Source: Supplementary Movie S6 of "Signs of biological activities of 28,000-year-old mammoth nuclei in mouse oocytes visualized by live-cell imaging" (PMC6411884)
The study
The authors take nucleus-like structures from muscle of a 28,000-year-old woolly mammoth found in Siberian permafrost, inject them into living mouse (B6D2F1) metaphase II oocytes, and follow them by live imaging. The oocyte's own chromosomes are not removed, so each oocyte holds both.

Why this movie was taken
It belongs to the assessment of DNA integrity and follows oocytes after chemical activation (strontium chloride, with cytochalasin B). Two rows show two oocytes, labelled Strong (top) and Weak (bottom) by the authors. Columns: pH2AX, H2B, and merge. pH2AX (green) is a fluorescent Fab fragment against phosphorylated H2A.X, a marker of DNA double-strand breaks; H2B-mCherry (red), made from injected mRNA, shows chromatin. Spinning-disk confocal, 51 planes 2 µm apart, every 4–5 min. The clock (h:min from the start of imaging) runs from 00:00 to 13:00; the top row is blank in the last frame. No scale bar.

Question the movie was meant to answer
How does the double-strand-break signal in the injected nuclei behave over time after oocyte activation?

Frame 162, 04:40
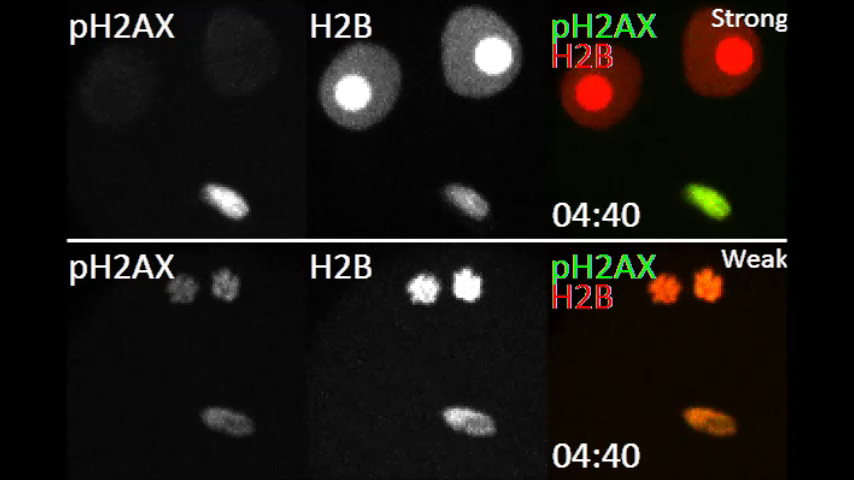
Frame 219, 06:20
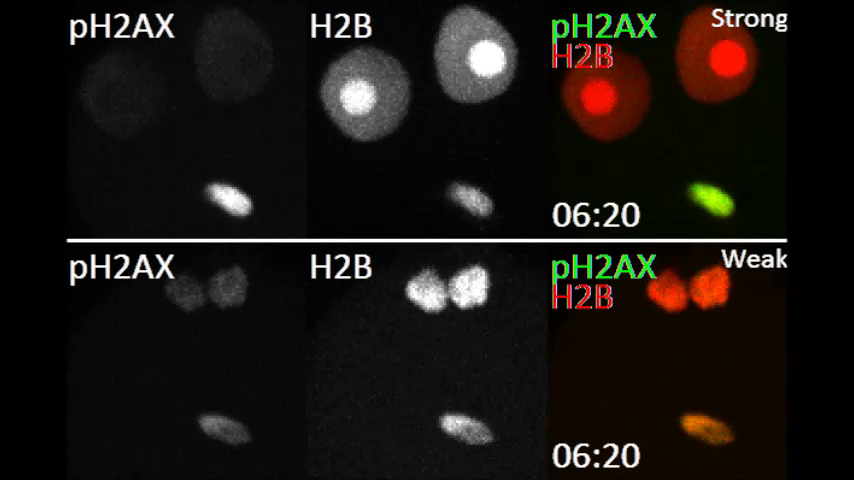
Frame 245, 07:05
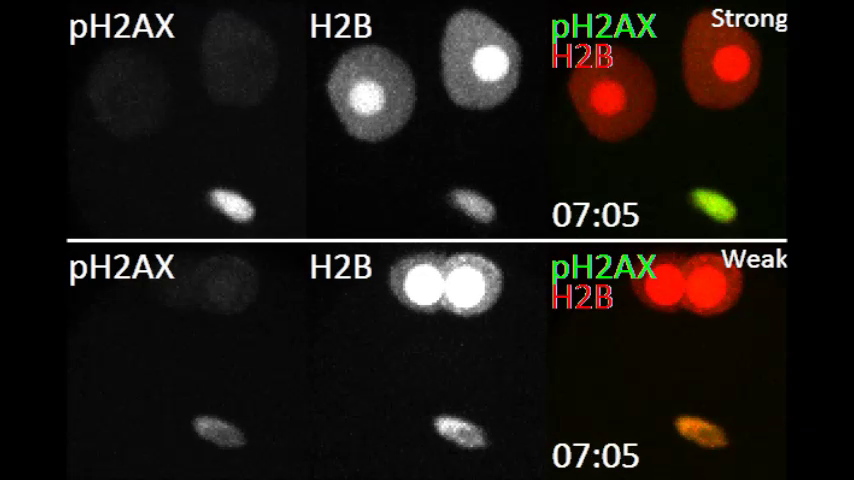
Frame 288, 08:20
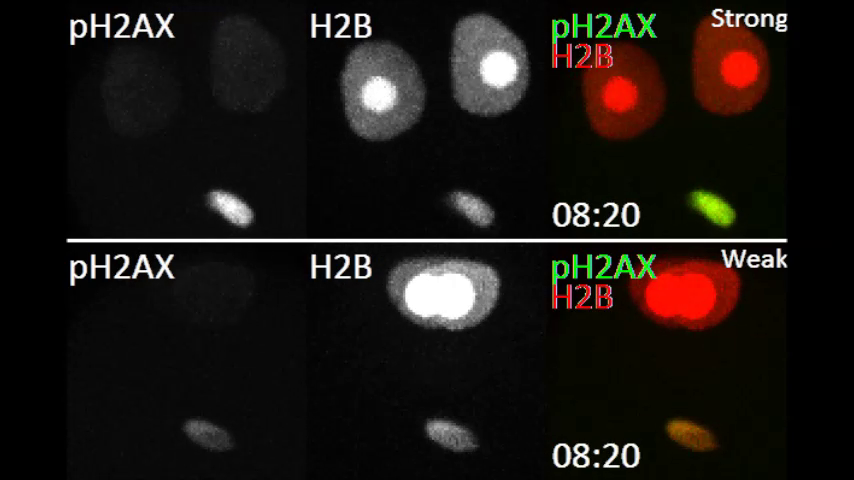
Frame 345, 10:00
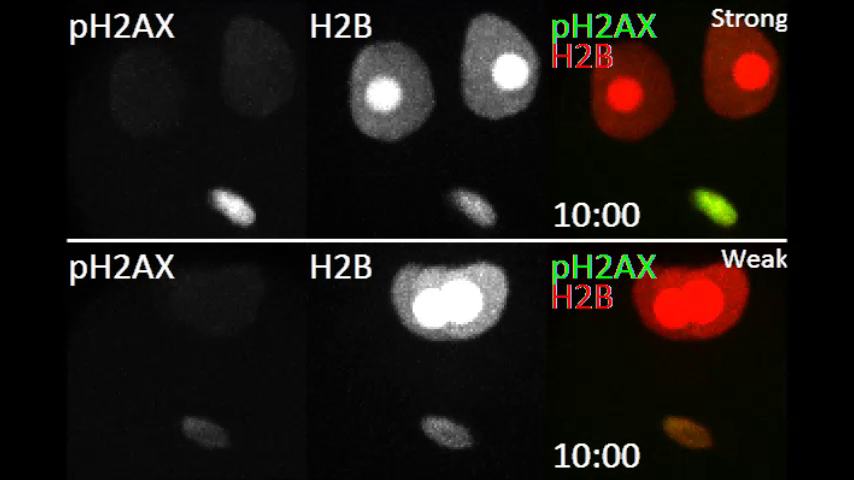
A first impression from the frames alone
The two ancient nuclei retain oocyte-supplied H2B differently, and retention parallels pH2AX. Frames: after free H2B drains into the pronuclei, Weak's mammoth nucleus loses H2B and pH2AX nearly together, ending at about half and under a third of their starting levels. Strong's keeps most of its H2B and nearly all of its pH2AX for hours. Inference: H2B may be truly incorporated in one nucleus and loosely bound in the other. If the mammoth's own histones are degraded, much of the pH2AX could sit on H2A.X supplied by the mouse oocyte, so signal strength would report how many nucleosomes can be rebuilt on the ancient DNA as well as how broken it is. Strong and Weak could then differ in chromatin quality rather than repair.

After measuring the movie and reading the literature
One mammoth nucleus sheds mouse histone, another doesn't
After egg activation, one of two injected mammoth nuclei slowly lost more than half of its mouse-supplied histone H2B together with most of its DNA-break signal while the other kept both, but in both nuclei the break signal also changed for hours without any matching histone change.

The tests that would settle this (DNA stain, tagged mouse H2A.X, FRAP) cannot be run on these movies, so the cause is untested. The observation has a real but small core: one nucleus.

What is seen. In the Weak oocyte the mammoth nucleus keeps its mouse-made H2B for seven hours, then loses it: 145 at 7 h, 53 at 12.9 h. pH2AX falls from 69 to 18.5, r=0.99, and a fixed disc agrees. Edge sharpness and pronuclear Fab stay flat, so defocus, bleaching and Fab exhaustion are unlikely. Strong keeps its H2B and most of its plateau pH2AX. So 1 of 2 nuclei shows co-loss.

What the reader got wrong. Loss begins at about 07:05, after the pronuclei drain free H2B, not at anaphase. The signals uncouple in 2 of 2 nuclei: Weak's pH2AX drops 17% in four hours while H2B rises, and Strong's climbs about 1.8-fold on flat H2B. Even in the late phase H2B leads for an hour, then pH2AX falls faster.

Is it general? No: 0 of 3 other injected nuclei lose H2B when pronuclei form (S2, S4). Strong's free H2B drains as far as Weak's without loss, so pool depletion alone is not enough.

Support for the reader's idea. In 2 of 2 nuclei of S5, before activation, pH2AX rises with H2B (8.3- and 9.5-fold; 2.6- and 2.9-fold) while pH2AX on the mouse plates stays flat. This fits H2A.X arriving with oocyte histone, but shared timing or access fits too: detrended r is 0.47 and 0.75, and frame-to-frame correlation in Weak is only 0.14. At overlapping H2B the two S5 nuclei differ about 3-fold in pH2AX, so histone amount does not set the level.

The paper's ratio. In Weak the mouse plate's ratio also falls early (0.83 to 0.41; mammoth 0.62 to 0.49), so this nucleus's early decline is not clearly specific to repair. This is 1 of 4 oocytes: in Strong and both S5 oocytes plate and mammoth ratios diverge.

Source paper. Fig. 4i plots only the ratio, to 8 h, and the text reads its fall as suggesting repair. I read, but did not view, Fig. 3 and the supplementary figures (legends only). Histone assembly on foreign DNA in mouse eggs is known.

Verdict: late co-loss seen in one nucleus; mouse origin of the H2A.X inferred; chromatin degradation and repair not excluded.

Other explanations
1. Chromatin or DNA loss from Weak's nucleus after activation (about 20%). For: both channels fall and the nucleus swells about 20%. Against: the outline persists and no fragments are seen. No DNA stain, so not excluded; it would mimic loose histone binding.

2. Authors' reading: repair in Weak, persistent or new breaks in Strong (about 20% as main cause). For: after 8 h pH2AX falls faster than H2B; the ratio normalises for H2B; mouse MII oocytes can clear γH2A.X. In Strong the mouse plate ratio falls (1.02 to 0.70 by 1.7 h) while the mammoth ratio rises (0.69 to 0.87), so the mammoth signal has its own behaviour. Against, in Weak only: the mouse plate ratio falls too (0.83 to 0.41, mammoth 0.62 to 0.49, by 3.5-3.9 h; r=0.95, but any two steady trends correlate), partly because its H2B rises. Parallel plate and mammoth decline is 1 of 4 oocytes: not in S6 Strong, nor in the two S5 oocytes, where the mammoth ratio is roughly flat.

3. Fab competition (contributor). For: in 2 of 2 S6 oocytes mammoth pH2AX rises as mouse chromosomes lose theirs (Strong 1.8-3 h; Weak 5.6-7 h, 1.23-fold). Untested as a cause; cannot explain Weak's late fall.

4. Bleaching, defocus, display scaling (about 5% for Weak's loss). Strong is flat for hours; edge sharpness and pronuclear Fab are flat. Row scaling and clipping prevent absolute comparison between rows.

5. Histone dose or oocyte timing (about 10%). Weak leaves metaphase about 4 h later than Strong. Not excluded with one oocyte each.

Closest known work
Nearest: PMC6411884 (source, opened): same nuclei, ratio only, read as damage and repair. Left as new: the separate traces, showing late co-loss in 1 of 2 nuclei after the plotted 8 h, and co-gain in 2 of 2 before activation.
PMC6560220 (opened): DNA beads in mouse eggs gather H2B-mCherry and other core histones. Same: oocyte histone assembles on foreign DNA. Differs: no H2A.X, no loss reported in the passages read.
PMC4156308 (opened): somatic nuclei in Xenopus oocytes take up oocyte cherry-H2B and swap transcription factors. No pH2AX in the passages read.
PMC5440048 (opened): FRAP of eGFP-H2B as a chromatin-looseness measure in mouse zygotes; cites Nashun 2010 on H2A variant deposition, not opened.
PMC7093498 (opened): review of cloning; maternal H3.3 replaces donor H3; nothing on H2A.X with my terms.
PMC6018751 (opened): mouse MII oocytes raise γH2A.X and clear it about 4 h after etoposide; supports repair competence.
PMC5226530 (abstract only): low γH2AX need not mean breaks.
Oocyte H2AX deposition in nuclear-transfer embryos (Nashun and colleagues) is a recalled, untested lead; my search did not return it.

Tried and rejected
Defocus, bleaching and Fab exhaustion for Weak's late loss. Tight-mask H2B loss in Strong (mostly vanishes with a fixed disc). One-to-one link of H2B and pH2AX at all times (fails in 2 of 2 S6 nuclei). General post-pronuclear H2B loss (0 of 3 other nuclei). An oocyte-wide fall of the ratio as a general rule (only 1 of 4 oocytes). Depletion of the free pool as a sufficient cause (Strong drains too, without loss). The S2 mammoth segment merges with a pronucleus after about 5:50 and is used qualitatively. Pixel-wise H2B-pH2AX correlation (0.6-0.8) not used: projection thickness alone would give it. One script ran out of memory and was redone.

